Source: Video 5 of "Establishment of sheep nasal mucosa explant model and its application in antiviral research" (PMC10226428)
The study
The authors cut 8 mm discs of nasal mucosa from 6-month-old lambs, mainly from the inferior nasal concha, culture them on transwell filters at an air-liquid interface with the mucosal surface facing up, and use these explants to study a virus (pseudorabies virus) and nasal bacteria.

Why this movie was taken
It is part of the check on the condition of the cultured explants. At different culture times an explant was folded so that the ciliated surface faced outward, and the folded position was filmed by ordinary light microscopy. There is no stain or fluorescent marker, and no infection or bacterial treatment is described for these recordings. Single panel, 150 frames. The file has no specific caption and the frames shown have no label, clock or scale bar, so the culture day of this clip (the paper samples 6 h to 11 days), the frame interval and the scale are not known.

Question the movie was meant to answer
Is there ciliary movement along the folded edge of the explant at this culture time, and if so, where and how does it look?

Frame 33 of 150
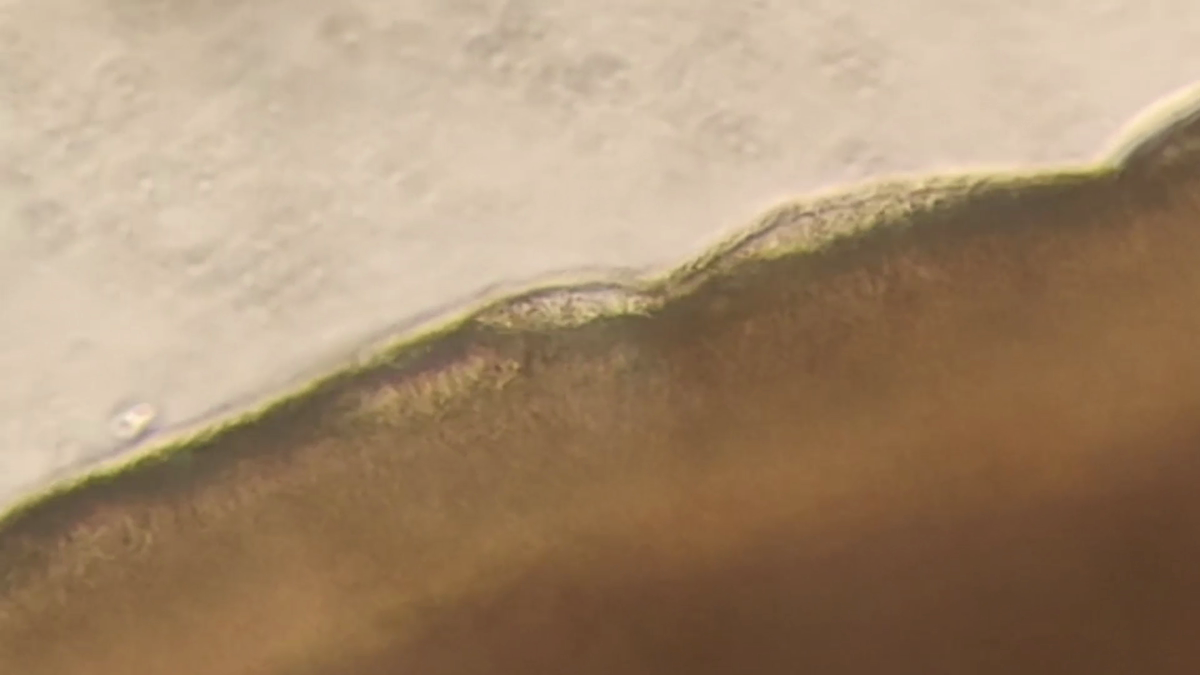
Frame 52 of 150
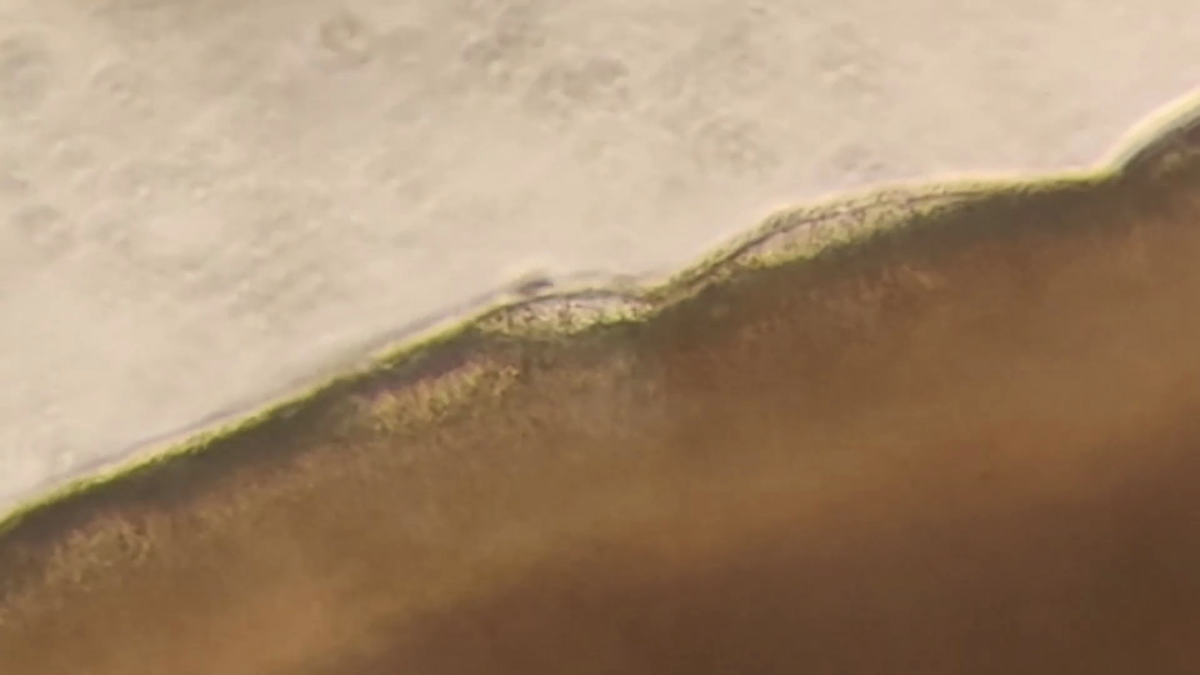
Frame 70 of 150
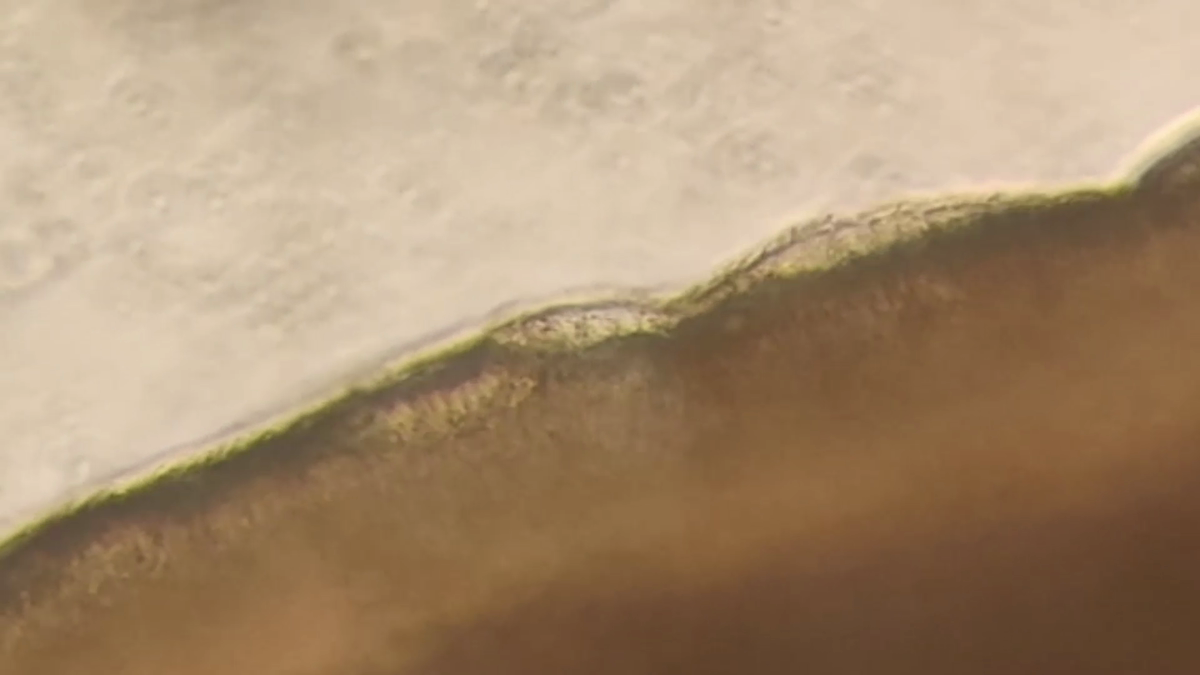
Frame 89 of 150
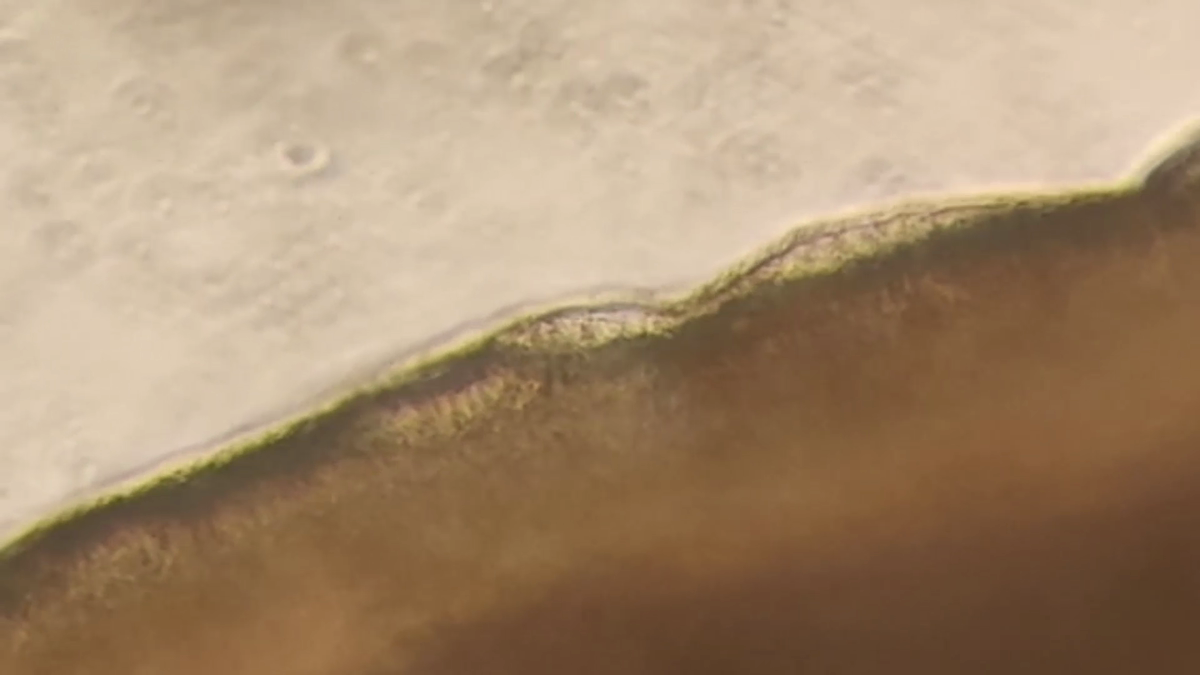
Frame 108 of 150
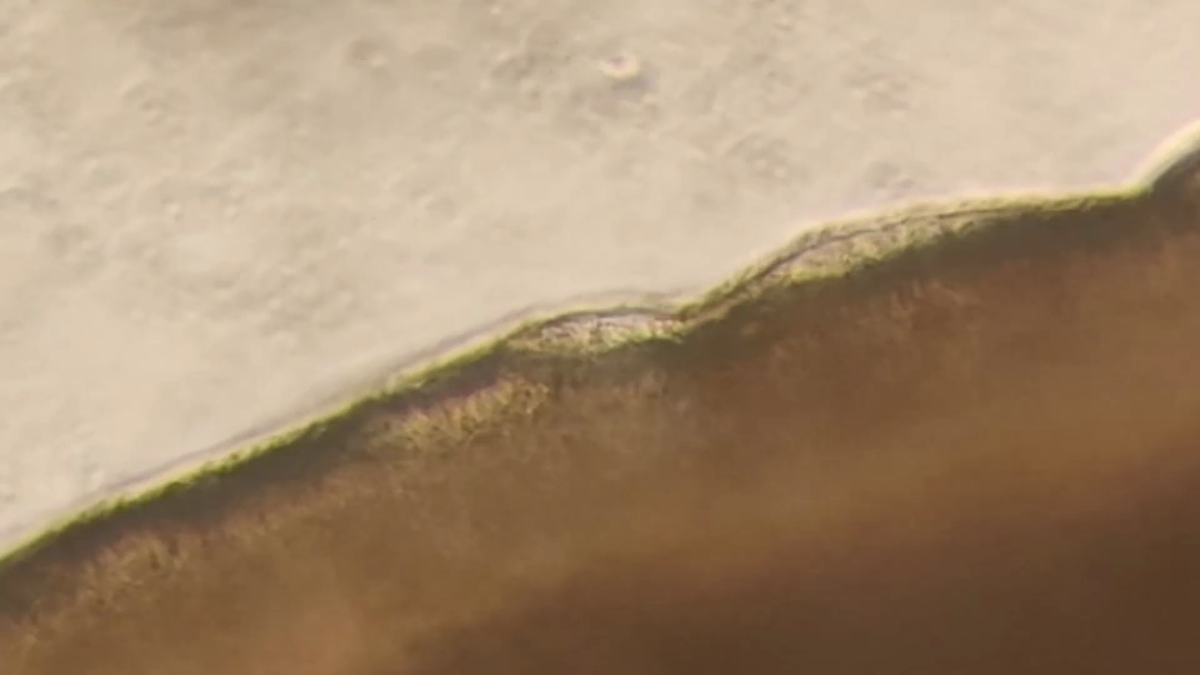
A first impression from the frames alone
Transport is fastest next to the epithelium, while two bodies farther out move together. Seen: the two-lobed body beside the fringe covers nearly equal steps between sampled frames 30 and 56. The ring farther out averages roughly three quarters of that pace, with pauses and surges. Between frames 115 and 124 the ring and the dark speck lie at different distances from the fold, yet take similar steps and surge together. Established: flow past a passive wall is slowest at the wall, whereas cilia drive fluid from the wall. Inference: there may be a fast ciliary layer beside the border and an almost uniform, disturbed stream outside it. The bodies pass at different times and unknown depths, so the profile is not proven.

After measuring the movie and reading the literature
Fluid runs fastest beside the beating cilia
In this movie of living sheep nose lining, drifting cells and debris nearer the cilia move faster than those farther out in the same frames, and the farther ones surge and even slip back in unison, possibly because the surrounding fluid is being shaken, which was not tested.

First, what could not be tested: there is no clip with stopped cilia, no known depth, no scale and no record of vibration. Causes below are inferred.

The clip was made to show whether cilia beat on a folded sheep nasal explant. Drifting cells and debris also report fluid movement. The reader compared three bodies and suggested a fast layer beside the cilia with a disturbed, nearly uniform stream outside.

The observation holds in this movie. After removing drift, the two-lobed body near the border moves at 20.2 px/frame; the ring, over 200 px out, averages about 16. Background subtraction revealed six more faint bodies. In 8 of 9 same-frame pairs the nearer body is faster, with one tie, which largely removes the worry that bodies passed at different times. The pairs share bodies, and only one body is truly near. A thin fast layer is not supported: a body 66-134 px out is as fast, and the near body itself slows to about 14 px/frame on part of its path.

The shared surging is real. Ring and speck step together with r = 0.99 and both slip backwards at frames 114-116 while background debris stays still. Other outer pairs agree at r = 0.88-0.95, less with a second tracking variant (0.47-0.65 for three pairs). The near body takes up about 0.15 of the movement. Frame timing or camera shake cannot produce this.

My explanation is a steady stream driven by the border plus a rocking of the bath damped near the tissue. The first fits published bead measurements. The second is less certain: the fringe shows no peak at the surge rate and theory confines ciliary oscillation to the edge, but no shaking source is seen.

Other movies agree unevenly. In Video 8 a body beside the border covers about 24 px/frame while a ring far out covers about 16 (positions read from frames 102-114). Video 4 gives 19.8 against 14.5 and Video 1 gives 24.5 against 17.4 in the same frames, with one reversed pair in Video 1. Video 11 is weak (17.3 against 15.7) and Video 6 shows no gradient. Shared surges appear in Videos 4, 6 and 8, weakly in 11, and not in 1.

The paper reports only that cilia vibrate at high speed; flow is not mentioned. The gradient is established for human nasal ciliated edges (PMC5510807). This is a known effect with an unexplained, probably mechanical disturbance added, useful mainly as a caution when tracking debris in such clips.

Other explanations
Uneven frame timing or dropped frames (under 3%): cannot make bodies go backwards, and A keeps fairly even steps while F4 and F5 surge in the same frames.

Camera jitter or registration error (about 3%): surge steps correlate weakly with background steps (8 of 9 bodies |r| 0.39 or less; the ring reaches -0.44), and debris is still while both bodies retreat.

Surges made by collective ciliary beating or by recirculation it drives (about 25%): fringe flicker has no peak at 0.2-0.27 cycles/frame and the surge is smallest beside the cilia; the published model confines the oscillating part to very close to the edge. Aliasing keeps this open.

Bulk current unrelated to cilia carrying everything (about 12%): flow past a passive wall would be slowest at the wall, which 8 of 9 pairs contradict; Video 6 and the slow stretch of A would fit it.

Depth or size difference as a major contributor to the gradient (about 30%): outer bodies are blurred differently and may lie nearer the dish floor. Cannot be excluded.

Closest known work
PMC5510807 (opened), nearest: human nasal brushings in water, 195 beads, velocity against distance above the ciliated edge; fastest beads closest, profile essentially parabolic. Same: side view of a nasal ciliated edge, fastest beside the cilia. Differs: human, calibrated, distances to about 71 um, no shared surging in the passages read. Left as new: only the tissue (cultured sheep explant) and the shared outer surges, which have no tested biological cause.

PMC5510810 (opened): companion model; steady parabolic flow, oscillating part significant only very close to the edge. Explains the gradient; does not predict surging far out.

PMC5845650, PMC12779159 and PMC4518617 (search results only, not opened): models or bead tracking of cilia-driven airway flow.

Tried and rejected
Energy-peak tracking drifted onto static debris and the flickering fringe for several bodies. A wrong starting point made the first speck track stay still. Later correlation steps for the speck were poor (match 0.69), so ring and speck use positions read from frames and refined. The ring's apparent backward steps at 110-111 are not used: it passes over background debris.

In other movies, a second tracker was run on chosen bodies from the automatic tracks. It lost the near body of Video 8 (9.2 px/frame, match 0.58), which was then checked by eye. It did not confirm the slow outer bodies of Video 11 (match 0.58-0.75), so my earlier statement that the gradient is clear in Video 11 is withdrawn.

No parabola was fitted: scale and depth are unknown. A search on far-field ciliary flow returned mostly engineering papers.

